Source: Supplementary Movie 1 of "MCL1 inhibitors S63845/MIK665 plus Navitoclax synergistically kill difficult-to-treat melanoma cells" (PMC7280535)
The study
The authors treat melanoma cell lines and patient-derived melanoma cells with small molecules that inhibit the pro-survival proteins MCL1 (S63845) and BCLXL (A-1331852, or ABT-263, which also inhibits BCL2 and BCLW), alone or combined, and measure viability, proliferation and apoptosis.

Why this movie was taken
It is the vehicle control of the live-imaging series. SKMEL28 human melanoma cells, seeded in a 96-well plate 24 h before treatment, receive DMSO only, with no inhibitor; companion movies show drug combinations. A single field is filmed in an IncuCyte S3: phase contrast (grey) shows the cells, and green is the Caspase 3/7 Green reagent, added at the time of treatment, which reports active caspase 3/7, a sign of apoptosis. The area covered by cells (confluency) is used as the readout of proliferation. Images every 4 h for 48 h; clock at lower right (days, hours, minutes). Scale bar 400 µm; field 1.31 x 0.85 mm.

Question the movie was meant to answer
In vehicle alone, how do cell coverage, cell shape and the green caspase 3/7 signal behave over 48 h?

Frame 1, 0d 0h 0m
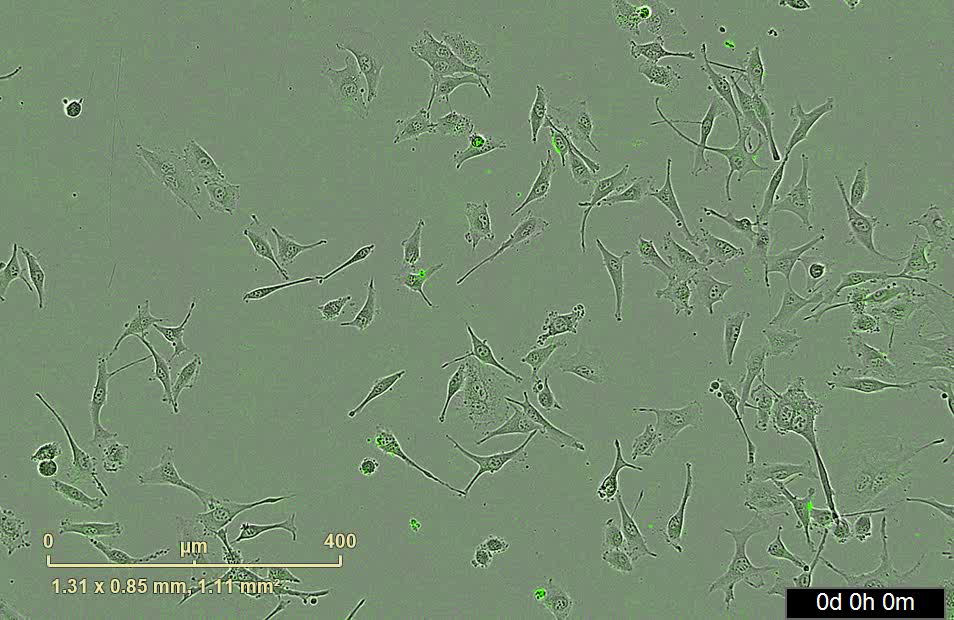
These SKMEL28 cells are adherent human melanoma cells that crawl, divide and survive as long as their mitochondria stay intact. In cells generally, MCL1 and BCLXL hold back BAX and BAK; if that restraint fails, the outer mitochondrial membrane is permeabilised, cytochrome c escapes, and caspase 9 activates caspases 3 and 7. Those executioners cleave the DEVD peptide in the reagent, freeing a dye that binds DNA, so a lasting bright nucleus reports apoptosis. The companion movies remove the restraint with inhibitors; here DMSO alone leaves it in place, so this population sets the baseline for growth and spontaneous death.

One day after seeding, the cells are attached and well short of confluence, crowded on one side of the field and scattered on the other, with ample free surface to grow into. Most are spindle-shaped or polygonal with long processes, as expected of adhesive, probably motile cells, and a few are very broad and flat, one apparently with two nuclei. A few rounded cells could be entering mitosis, loosely attached or dying. Caspase 3/7 signal is confined to a few small spots, some on cells and some on isolated fragments. Because the reagent has only just been added, these probably mark earlier death from plating, debris or background fluorescence.

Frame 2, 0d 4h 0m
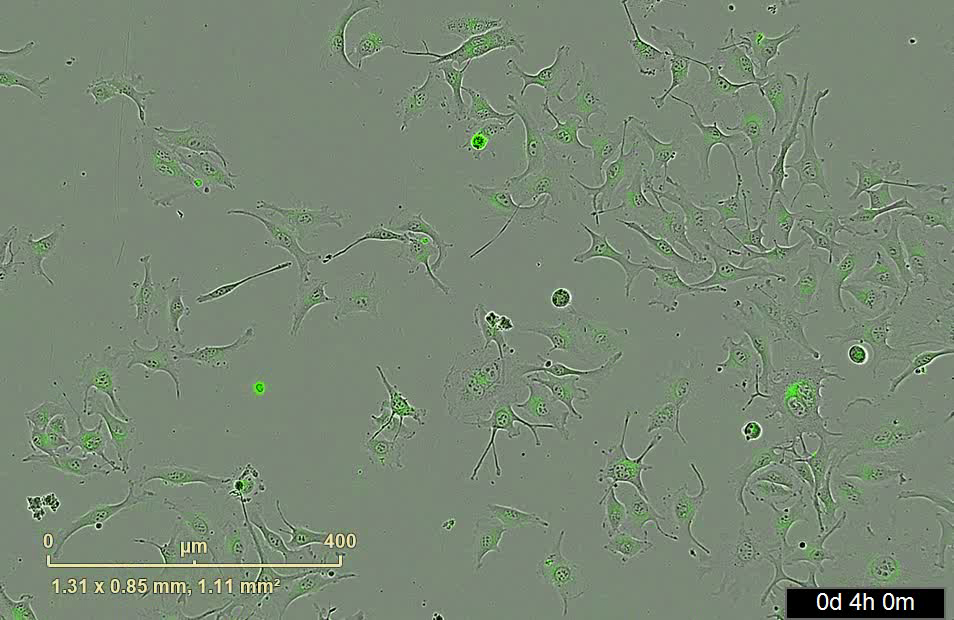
The melanoma cells are spreading and migrating. Over four hours most have changed position and shape, and many that were narrow spindles now have broad, thin lamellae, as expected if actin polymerisation and new adhesions are extending their edges. Coverage therefore rises slightly, probably more from spreading than from division. Three cells are now round and refractile; at least two have little signal and are probably in mitosis, though the next frame must show daughters to confirm it.

Most cells have gained a faint haze, often beside the nucleus. Because they stay flat with intact nuclei and nucleoli, this is probably dye uptake, autofluorescence or low background cleavage, not executioner caspase activation. By contrast, one body in the upper cluster, already marked at the start, is now rounded and intensely caspase 3/7-positive, consistent with a spontaneous apoptotic death. A few blebbed, grape-like clusters with little signal are probably dying cells or remnants, so background death is present but sparse.

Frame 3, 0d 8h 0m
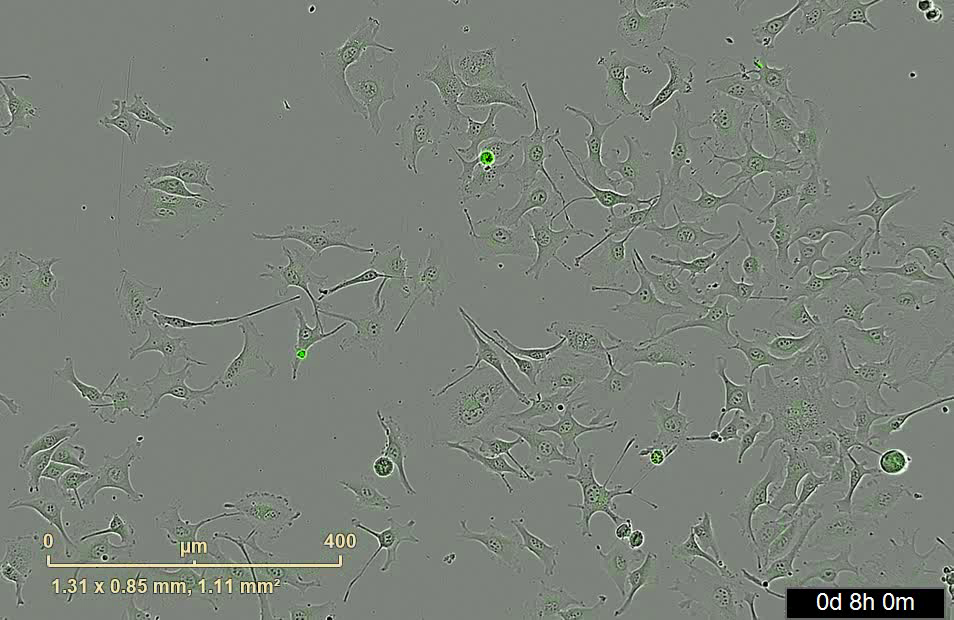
The melanoma cells continue to migrate and spread, and some are probably cycling. The three cells that were round at 4 h are no longer round in place, and flat or spindle cells occupy those areas. That fits mitotic exit and re-spreading, but a 4 h gap is too long to assign daughters. Better evidence for division is two pairs of small, touching round cells, one low in the field and one at its upper edge, which are probably newly separated daughters. Other cells have newly rounded, including a very large one, about 33 µm across against 22–25 µm for ordinary round cells, perhaps a polyploid cell entering mitosis. Coverage rises modestly.

A second death has probably begun: in the lower central area a cell has rounded, left thin retraction fibres behind and become speckled with caspase 3/7 signal. The dying body in the upper cluster stays strongly positive. The perinuclear haze has faded in most flat cells, while the glow over cell-free ground has fallen too, as it also does in a companion drug-treated well. The glow is therefore probably reagent or imaging background, and the perinuclear haze probably transient dye rather than apoptosis. A spot now sits on a spindle cell roughly 90 µm from where an isolated fragment lay, possibly the same debris picked up. Background death remains sparse.

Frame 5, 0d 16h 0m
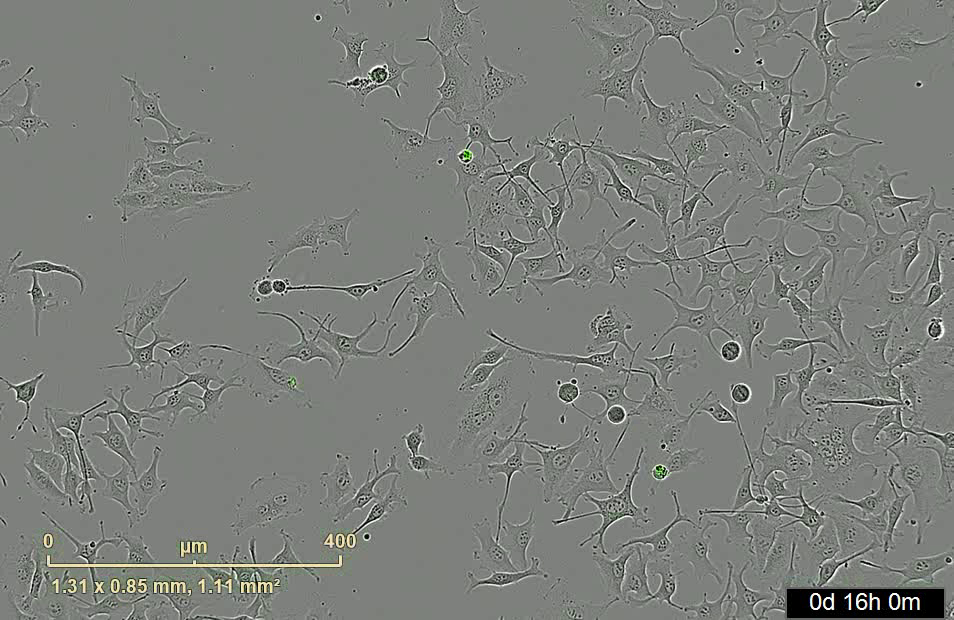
The melanoma cells are now proliferating as well as migrating, so both cell number and coverage have risen, most clearly in the crowded half. The touching round pairs seen at 8 h have flattened out, as expected when daughters rebuild adhesions after cytokinesis. At 12 h new pairs stood in the field, with a chain of four touching round cells in the crowded half, probably two sister pairs, though one multipolar division cannot be excluded; by 16 h these too were replaced by flat cells. At least three new round cells near the middle of the field hold a dark central band or mass, probably condensed chromosomes in mitosis, with little caspase signal. The very large round cell is no longer round, but its outcome cannot be traced.

The caspase 3/7-positive round body in the lower central area remains round and speckled eight hours on, which fits apoptosis rather than mitosis. The upper body has shrunk somewhat but stays positive, whereas the cell on the left carrying a bright spot survives well spread as the spot dims, supporting attached or engulfed debris. A granular, blebbed cell near the top may be dying. With the haze almost gone, spontaneous death remains rare while division continues.

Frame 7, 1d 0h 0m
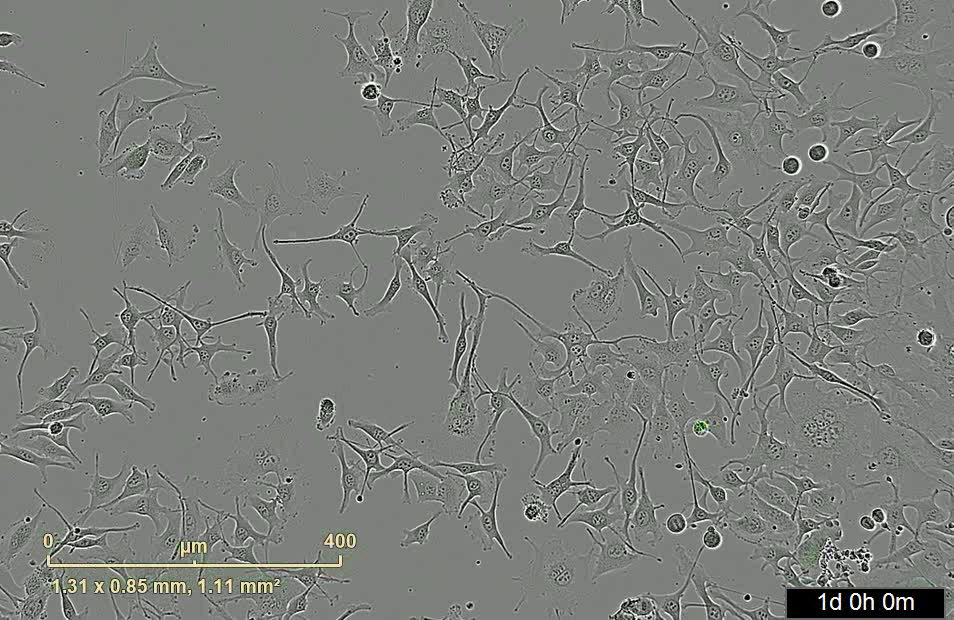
Proliferation continues to outpace death, and coverage rises again as cells fill the gaps in the crowded half and form more contacts on the sparse side. The round cells near the middle at 16 h no longer stand there, replaced by flat or spindle cells, which supports mitotic exit. New rounded cells have appeared across the field, including a small touching pair low in the crowded half, probably fresh daughters. The giant cell beside them stays flat with its cluster of nuclear bodies, so it is probably polyploid and shows no sign of dividing.

The lower apoptotic body remains positive but has moved about 50 µm relative to the field, perhaps carried by neighbours. The upper body had already lost its signal by 20 h. Dye released by caspase 3/7 should stay on DNA as long as the corpse does, so the corpse was probably degraded, engulfed or detached, and signal can undercount cumulative death. Near the lower edge, blebbed bodies gave way to a vesicular cluster with little caspase signal, probably a disintegrating cell; the adjacent flat cell's haze is ambiguous.

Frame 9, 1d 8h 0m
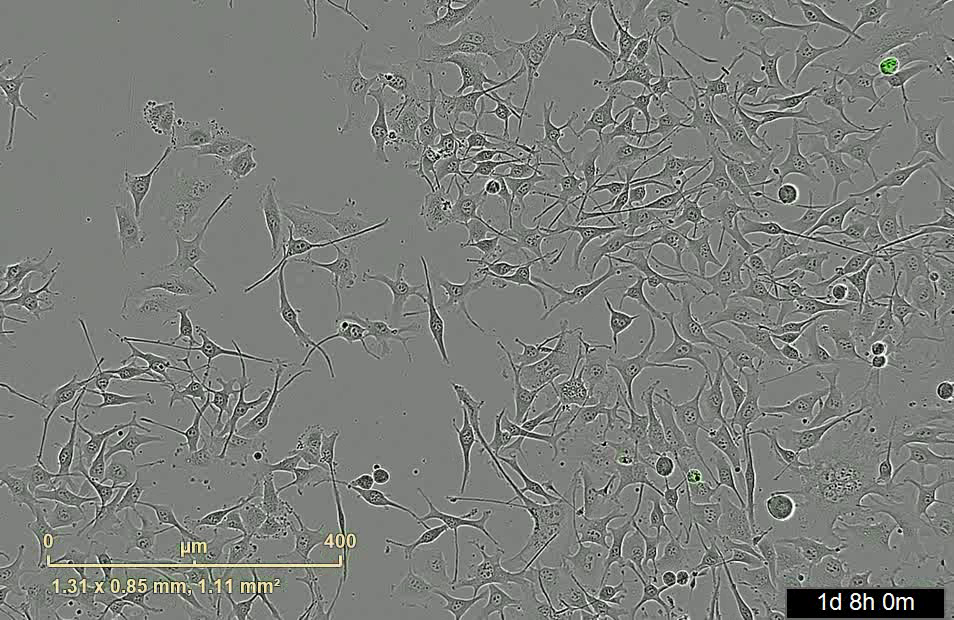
The melanoma cells keep dividing faster than they die, so the crowded half is closing into a nearly continuous layer while the sparse side keeps open ground. The small touching pair seen at 24 h is no longer round, and new pairs stand in both halves, consistent with successive rounds of cytokinesis and re-spreading. Beside the flat giant cell, a very large cell, about 33 µm across, has newly rounded, smooth and with little caspase signal. It probably comes from a broad flat cell there, and could be polyploid and in mitosis, or detaching before death.

One new death is clear. Near the upper edge of the crowded half, a large cell first rounded and blebbed with almost no signal, then became intensely caspase 3/7-positive within four hours, as expected when executioners fully activate. The lower apoptotic body persists, more weakly, with a fainter speckled fragment nearby. The vesicular cluster near the lower edge is not visible, but the field moved by about 60 µm after 24 h, enough to carry it behind the clock or out of view, so its fate is unknown. Spontaneous apoptosis remains rare.

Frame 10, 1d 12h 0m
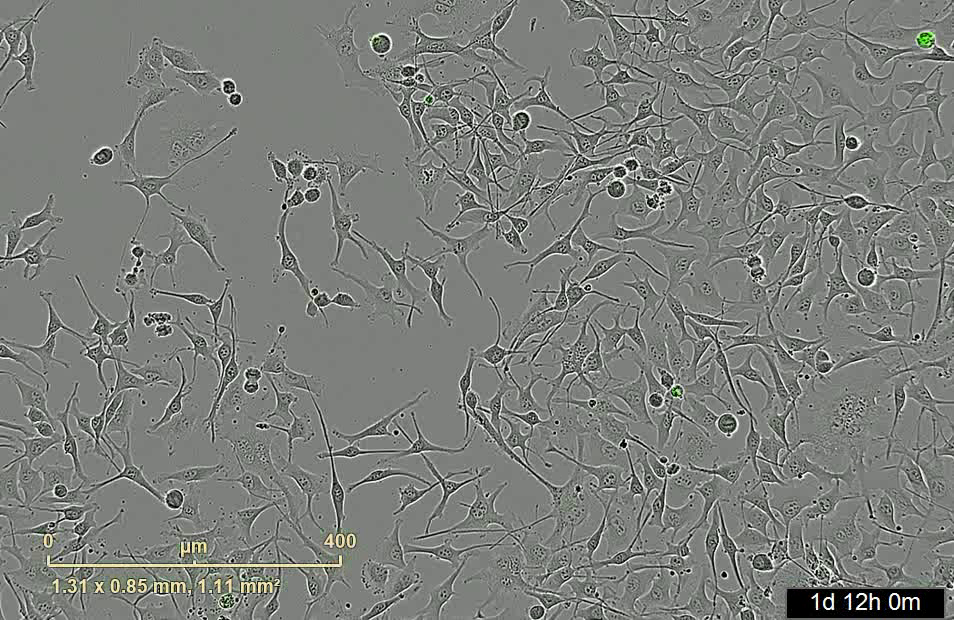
The melanoma cells keep dividing and moving, with more of them rounded than at 32 h. On the sparse side, the touching pair from 32 h has probably re-spread into spindle cells, while a new round pair replaces a flat cell there and a small group of round cells has gathered. Two other pairs, one in each half, hold dark bands facing each other across a narrow waist, as expected when chromosomes have separated and cytokinesis is under way. A round cell in the lower crowded half also has a dark central band. The very large round cell is no longer recognisable, so its fate stays open.

Blebbed clusters with little caspase signal now appear in both halves, and could be early or caspase-poor deaths. A round cell near the upper edge carries only a small positive speck at its margin; otherwise it is no brighter than mitotic cells, so it is not clearly dying, whereas a small body in the crowd below it is more distinctly positive. The intensely positive upper body has probably drifted with loose attachment, while the lower one persists. The field shifted by about 75 µm, so the speckled positive cell at the lower edge may simply have entered view. Vesicular material is visible again near the lower edge of the crowded half, so the cluster lost from view earlier may have persisted.

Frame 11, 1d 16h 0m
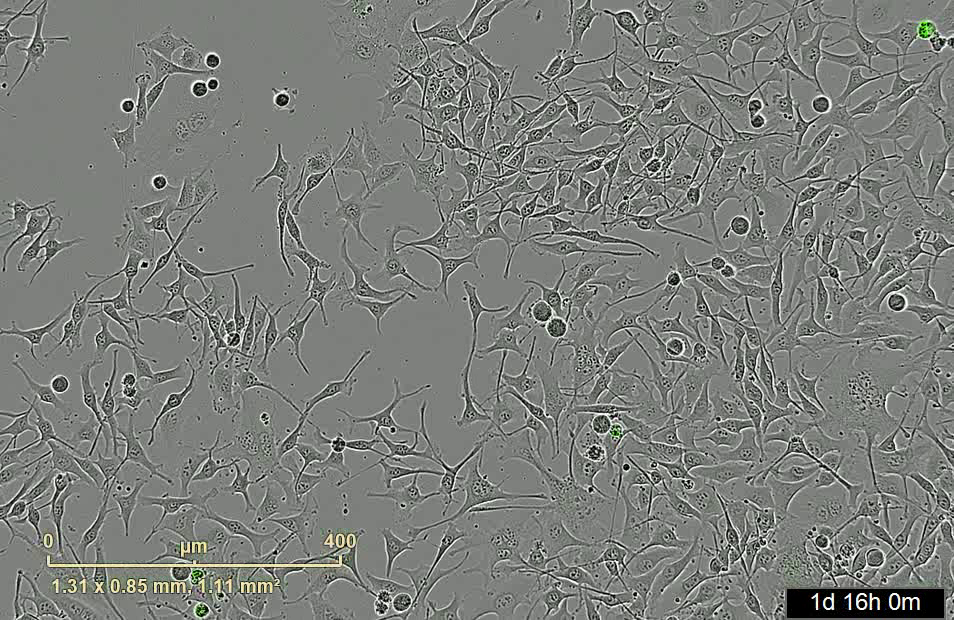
The melanoma population keeps turning mitotic cells back into adherent ones: the small round pairs in the upper crowded half, the cell with a clear metaphase-like band in the lower crowded half, and the round group on the sparse side are mostly replaced by flat or spindle cells. New round cells and pairs have appeared in both halves, so division continues. Two touching round cells at the border of the crowded half are each about 25 µm across, the size of other mitotic cells here, so they are probably neighbours in mitosis rather than daughters just separated. Coverage rises modestly, although open ground persists.

The round cell with a positive speck near the upper edge is no longer round. A broad flat cell with faint speckles and small dark bodies lies near its expected place at the edge, which fits re-spreading better than death, though identity is not secure. The upper dying body stays intensely caspase 3/7-positive. A similar faint body remains in the lower crowded half but over 100 µm from where the lower one stood, so it may have been displaced or may be a different corpse. A second positive body at the lower edge could be new or have drifted in. Blebbed cells remain scattered, so death is at most slightly raised.

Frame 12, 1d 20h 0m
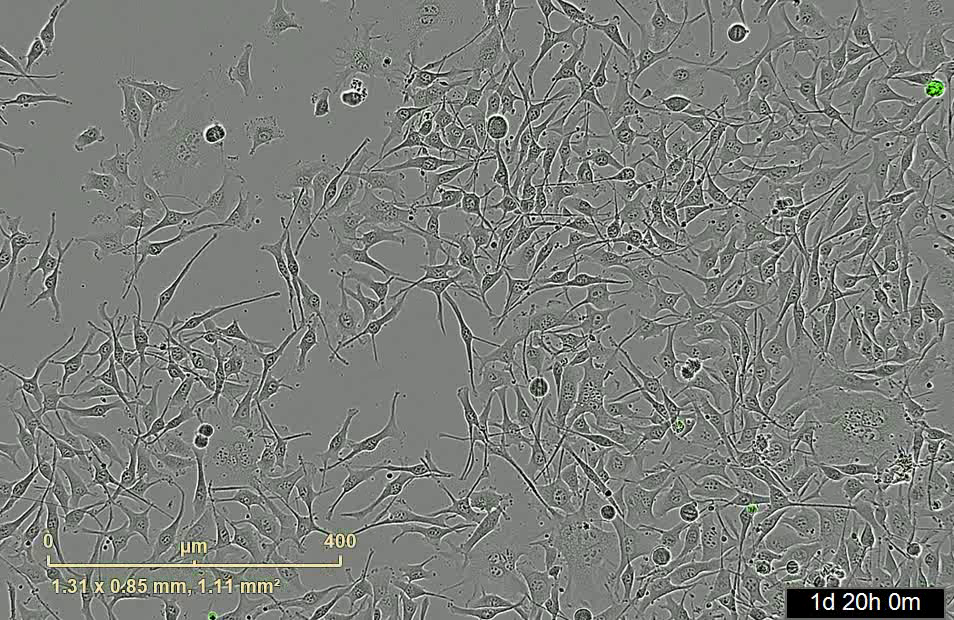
The melanoma cells continue through division, and daughters spread again: in the upper crowded half, nearly all the round cells and touching pairs seen at 40 h are replaced by flat or spindle cells with clear nucleoli, tightening that layer. On the sparse side, small spreading cells likewise stand where several were round. At least four round cells now show one or two dark bands, probably chromosomes in metaphase or anaphase, and a new pair has formed on the sparse side. One banded cell lies at the border of the crowded half, close to where two touching round cells stood at 40 h, and is similar in size. It may be one of them still in mitosis or a new entrant, while at least one of the two is no longer round; their fates cannot be traced.

Death continues alongside. In the crowded half, a smooth round cell or its blebbed neighbour has become a lumpy cluster with little caspase 3/7 signal, and a vesicular cluster has appeared beside the giant flat cell. The upper corpse stays strongly positive. The lower one is no longer identifiable; two faint positive spots may be its fragments or other deaths. The field shifted about 50–65 µm, so edge losses are unreliable.

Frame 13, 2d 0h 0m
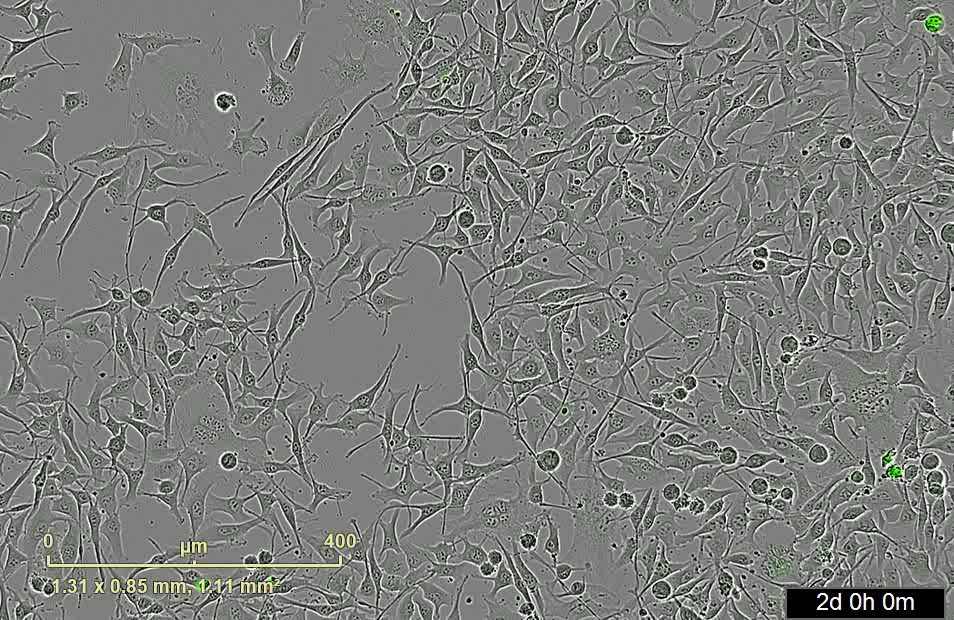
The melanoma cells end the series still dividing, with the strongest rounding so far. In the lower crowded half, many round cells and touching pairs now stand where flat cells dominated at 44 h, nearly all with little caspase 3/7 signal. Most are smooth and about 22–25 µm across, the size of mitotic cells seen earlier, which fits a cluster of mitoses and fresh daughters better than mass apoptosis. At least two pairs have knobbly, blebbed surfaces; daughters often bleb as they leave mitosis, but early death or weaker adhesion in the crowded layer cannot be excluded. Meanwhile the banded cells and the sparse-side pair from 44 h have mostly been replaced by adherent cells.

Death persists at a low level. A fragmented, strongly positive group now lies near the giant flat cell, where the vesicular cluster has gone; it may be that remnant turning positive or a separate death. The upper corpse remains positive 16 h after it first became bright, while the lumpy cluster is no longer recognisable. Speckled haze over intact giant cells is probably background.

The field shifted about 50 µm, so some lower cells are newcomers. Over 48 h, vehicle-treated cells kept their spindle or polygonal form and expanded, with sparse apoptosis and some open ground left.

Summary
SKMEL28 melanoma cells expand by linking adhesion to the cell cycle: flat cells migrate, round up for mitosis, divide, and their daughters re-spread. In cells generally, MCL1 and BCLXL restrain BAX and BAK, keeping mitochondria intact and caspases 3/7 inactive; DMSO leaves that control in place. At 0 h the cells were sparse, and by 4–8 h many had spread broad lamellae. Touching round pairs appeared by 8 h and were replaced by adherent cells by 16 h, a pattern that recurred through 48 h. Banded round cells at 16, 36 and 44 h, and waisted pairs at 36 h, support repeated division, although 4 h gaps prevent lineage tracing. By 32–40 h the crowded half was nearly continuous, and at 48 h it held many round cells and pairs, while some ground stayed open on the sparse side. Apoptosis was sporadic: one body in the upper cluster was intensely caspase 3/7-positive from 4 h and had lost signal by 20 h, a second became positive in the lower central area by 8 h, another cell near the upper edge fired between 28 and 32 h and stayed bright to 48 h, and a fragmented positive group lay near a giant cell at 48 h.

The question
The movie answers clearly in direction, only partly in amount. Coverage rose about twofold, from roughly 43% to 91% of the field by a texture-based estimate that includes cell halos, without reaching confluence. Most cells stayed spindle-shaped or polygonal, more slender where crowded, with intermittent mitosis-like rounding that was strongest at 48 h. Bright caspase 3/7 signal stayed confined to a few bodies, below about 0.1% of the field from 8 h on, without a sustained rise. The early haze over cells faded largely by 8 h as the glow over cell-free ground also fell; that glow fell alike in a companion drug-treated well, so the haze was probably not apoptosis. Field shifts of tens of micrometres between most frames, from the start, carry cells in and out at the edges; with lost corpses and one unreplicated field, they prevent a firm growth or death rate. The companion S63845 plus ABT-263 well, with many positive cells by 4 h and corpses still positive at 48 h, shows that the reagent would have reported widespread apoptosis here.

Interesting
Giant flat cells with clustered nuclear bodies persist at 0, 8, 32 and 48 h, and very large round cells, about 33 µm across against 22–26 µm for ordinary mitotic cells, appear at 8 and 32 h. They may be polyploid cells that survive and sometimes enter mitosis. I am fairly confident of persistence, not of ploidy or division. H2B-reporter tracking with DNA-content measurement would test this, and BH3-mimetics could show whether they depend on different survival proteins.

Blebbed or vesicular clusters with little caspase 3/7 signal recur, notably at 24 h and 36–44 h. They could be caspase-poor death, early apoptosis or old remnants; confidence is low to moderate. Imaging every 10 minutes with annexin V and a membrane-impermeant dye, with and without a caspase inhibitor, would separate these.

Round cells cluster in the lower crowded half at 48 h. Related cells may cycle in partial synchrony, or crowding may weaken adhesion; confidence is low. Phospho-histone H3 staining, FUCCI reporters and lineage tracking across replicate fields would distinguish them.

